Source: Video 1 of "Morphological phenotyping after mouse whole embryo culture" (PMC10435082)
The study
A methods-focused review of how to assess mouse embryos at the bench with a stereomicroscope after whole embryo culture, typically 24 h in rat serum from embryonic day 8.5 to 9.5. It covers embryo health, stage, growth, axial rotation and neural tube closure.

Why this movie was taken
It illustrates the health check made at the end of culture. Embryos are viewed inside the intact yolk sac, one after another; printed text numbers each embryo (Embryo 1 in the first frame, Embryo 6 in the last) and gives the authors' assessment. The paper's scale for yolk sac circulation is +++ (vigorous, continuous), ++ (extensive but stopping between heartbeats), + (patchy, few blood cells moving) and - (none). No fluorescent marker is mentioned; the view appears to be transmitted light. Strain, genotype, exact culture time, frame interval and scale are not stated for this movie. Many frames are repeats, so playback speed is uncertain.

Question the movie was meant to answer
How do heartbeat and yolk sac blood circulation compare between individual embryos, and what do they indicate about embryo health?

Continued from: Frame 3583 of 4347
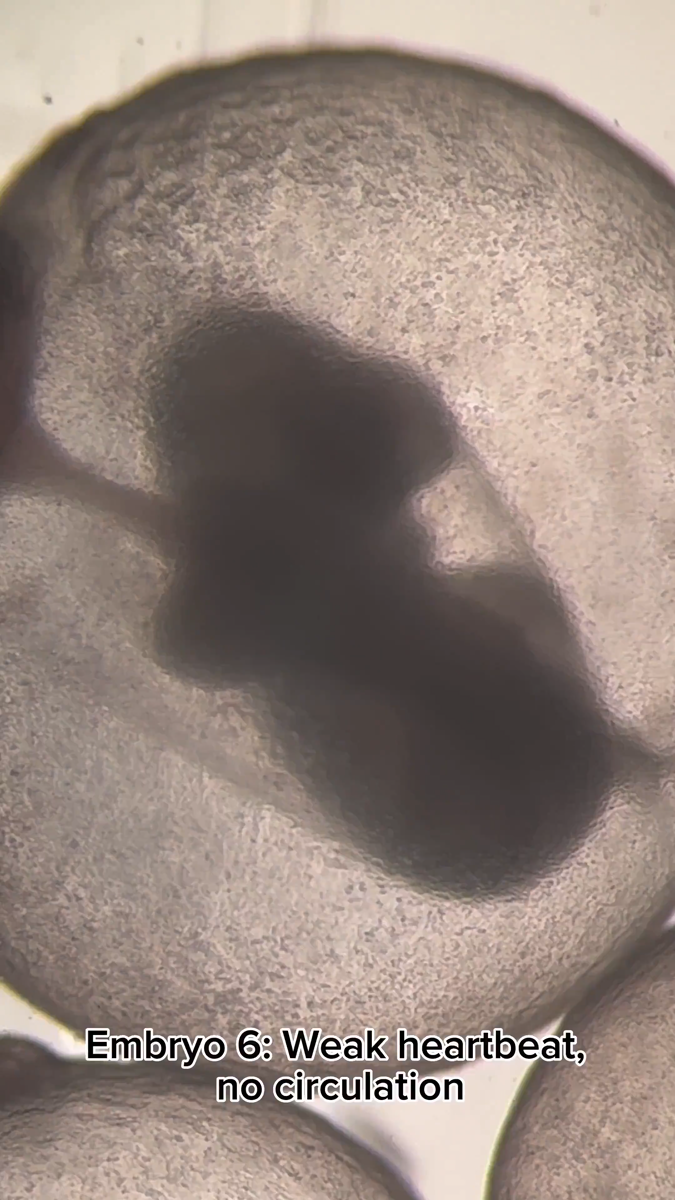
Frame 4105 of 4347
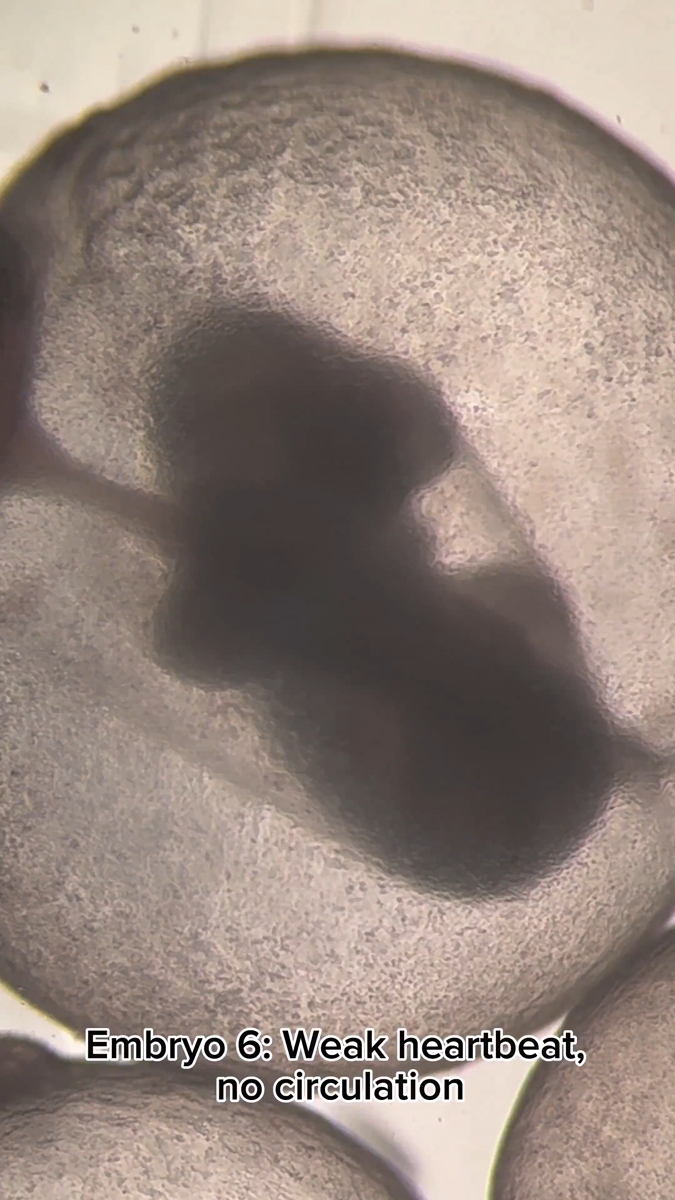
Embryo 6's heart keeps beating slowly and weakly. The thinner lobe under the bridging membrane contracts three times, about 200 frames apart, and is in the third contraction in the current frame. Each time the side against the membrane bulges outward first, and the side facing the gap draws in a few frames later, so the contraction probably travels through the heart wall in order. The displacement is only about 2% of the lobe's width and hardly varies between beats, which suggests a steady pacemaker driving muscle that shortens little.

The strokes still move no visible blood. No haemoglobin pool fills or empties in the lobe, the warm patch in the larger lobe keeps its strength, and the specks in the yolk sac wall hold their arrangement, as fixed endoderm or unperfused blood cells would. If the warm patch holds primitive red cells, they are probably stagnant. The movie cannot tell a pump too weak to eject from one with too few red cells or no continuous vessel to fill.

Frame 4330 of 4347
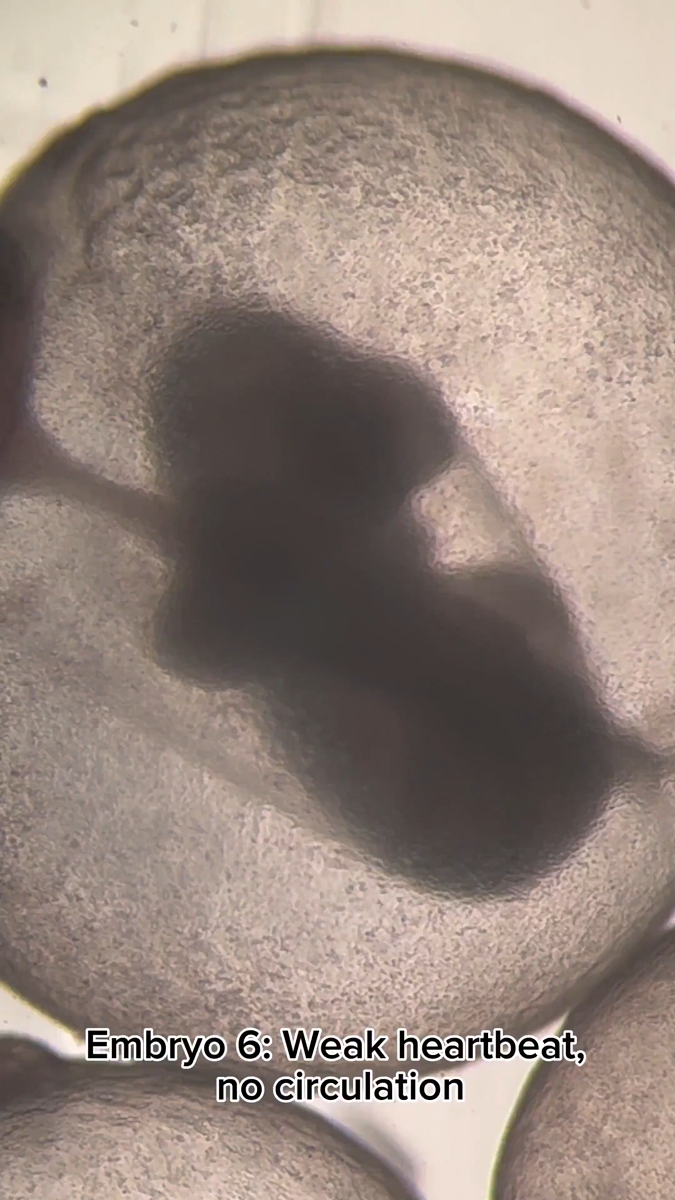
Embryo 6's heart ends the movie still beating without visible circulation. The thinner lobe relaxes from the previous contraction, rests, contracts once more about 180 frames after the last, and is nearly relaxed in the current frame. The specks in the yolk sac wall hold their arrangement, so no primitive red cells are seen in transit.

Across the six embryos, the clearest divide is whether the beat exchanges blood with a filled circuit. Embryo 1 and the embryos shown for 2 and 3 had chambers that emptied and refilled; 4 and 5 showed no localised beat, and 6 only a small twitch, all without blood-filled trunks despite distended sacs. Embryo 6 beats at about the same spacing as embryo 2, so a slow rhythm alone does not explain its failure; a small stroke, few red cells or an interrupted vessel could. In mouse Mlc2a mutants, reduced atrial contraction leaves the yolk sac plexus unremodelled (PMC4138559), so a weak early pump could have produced such a sac. Living cardiomyocytes can thus twitch without perfusing tissue, leaving the embryo probably reliant on diffusion.

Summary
In the mouse embryo at this stage, a looped heart tube pumps primitive red blood cells through the yolk sac, where nutrients and gases are exchanged; in other studies, this flow remodels the first capillary plexus into trunk vessels (PMC4138559). The movie compares individuals, not one embryo over time. Embryo 1 (frames 190–982) had blood-filled sac trunks and a probable heart chamber that emptied and refilled regularly, about every 40 frames. The embryo captioned "Embryos 2 and 3" (991–1594) beat about every 190 frames with long filled rests. The uncaptioned one after it (1594–2197) beat unevenly, 90 to 170 frames apart, beside a broad vessel that stayed filled. Embryo 4 (2197–2557) showed no pumping and a nearly colourless sac. Embryo 5 (2557–3205) was a short, knobbly body without a localised beat or filled trunks. Embryo 6 (3205 to the end) had a larger, lobed body in which one thin lobe twitched weakly about every 190 frames, without moving visible blood. Views moved closer at 2737 and 3583; those apparent enlargements were not growth.

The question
The movie answers most of it. Embryos 1 to 3 look healthier: their heart chambers exchange blood with a filled circuit, steadily and fast in embryo 1, slowly or unevenly in embryos 2 and 3 (991–2197). Embryos 4 (2197–2557) and 5 (2557–3205) lack visible pumping and filled trunks, supporting failed circulation; embryo 5's poorly formed body also fits the stated delay. Embryo 6 (3205–4330) supports both readings, weak heartbeat and absent circulation: its contractions are visible but move the heart wall by only 2–3% of its width. Individual blood cells could not be followed, so "continuous" and "strong" flow, and the difference between +++ and ++, remain the authors' readings. Beat spacing is known only in frames, because playback speed is not stated and may differ between clips.

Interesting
1. Embryos 2 and 6 beat at about the same slow spacing, yet only embryo 2 visibly moves blood (991–1594; 3205–4330). Rate alone may therefore say little about perfusion, while stroke size and blood content say more. I am confident of the spacing, less of the reason. Cooling or a shared pacemaker limit could set the rate. High-speed imaging at controlled temperature, with wall motion and labelled red cells recorded together, would test this.

2. Embryo 5's body, membrane and sac wall are rocked together three times, about 165 frames apart (2737–3178), although it is scored as having no heartbeat. Confidence in the movement is moderate; a push from outside or a hidden contraction could cause it. Imaging the embryo alone, with a calcium reporter in the heart, would separate them.

3. The yolk sacs of embryos 4 to 6 stay distended without visible circulation (2197–4330). Their endoderm may regulate fluid independently of blood flow. I am confident of the distension, not the cause. Measuring sac volume with and without ion-transport inhibitors, in embryos with and without a beating heart, would test this.

4. Embryo 4 keeps a small warm patch in its sac wall (2404–2548), and embryo 6 a fainter one in its body that stays constant while the heart twitches. These may be red cells that formed but stayed put. Confidence is low. Embryonic globin and endothelial staining, plus dye injection to test vessel continuity, would separate missing blood, a weak pump and interrupted vessels.

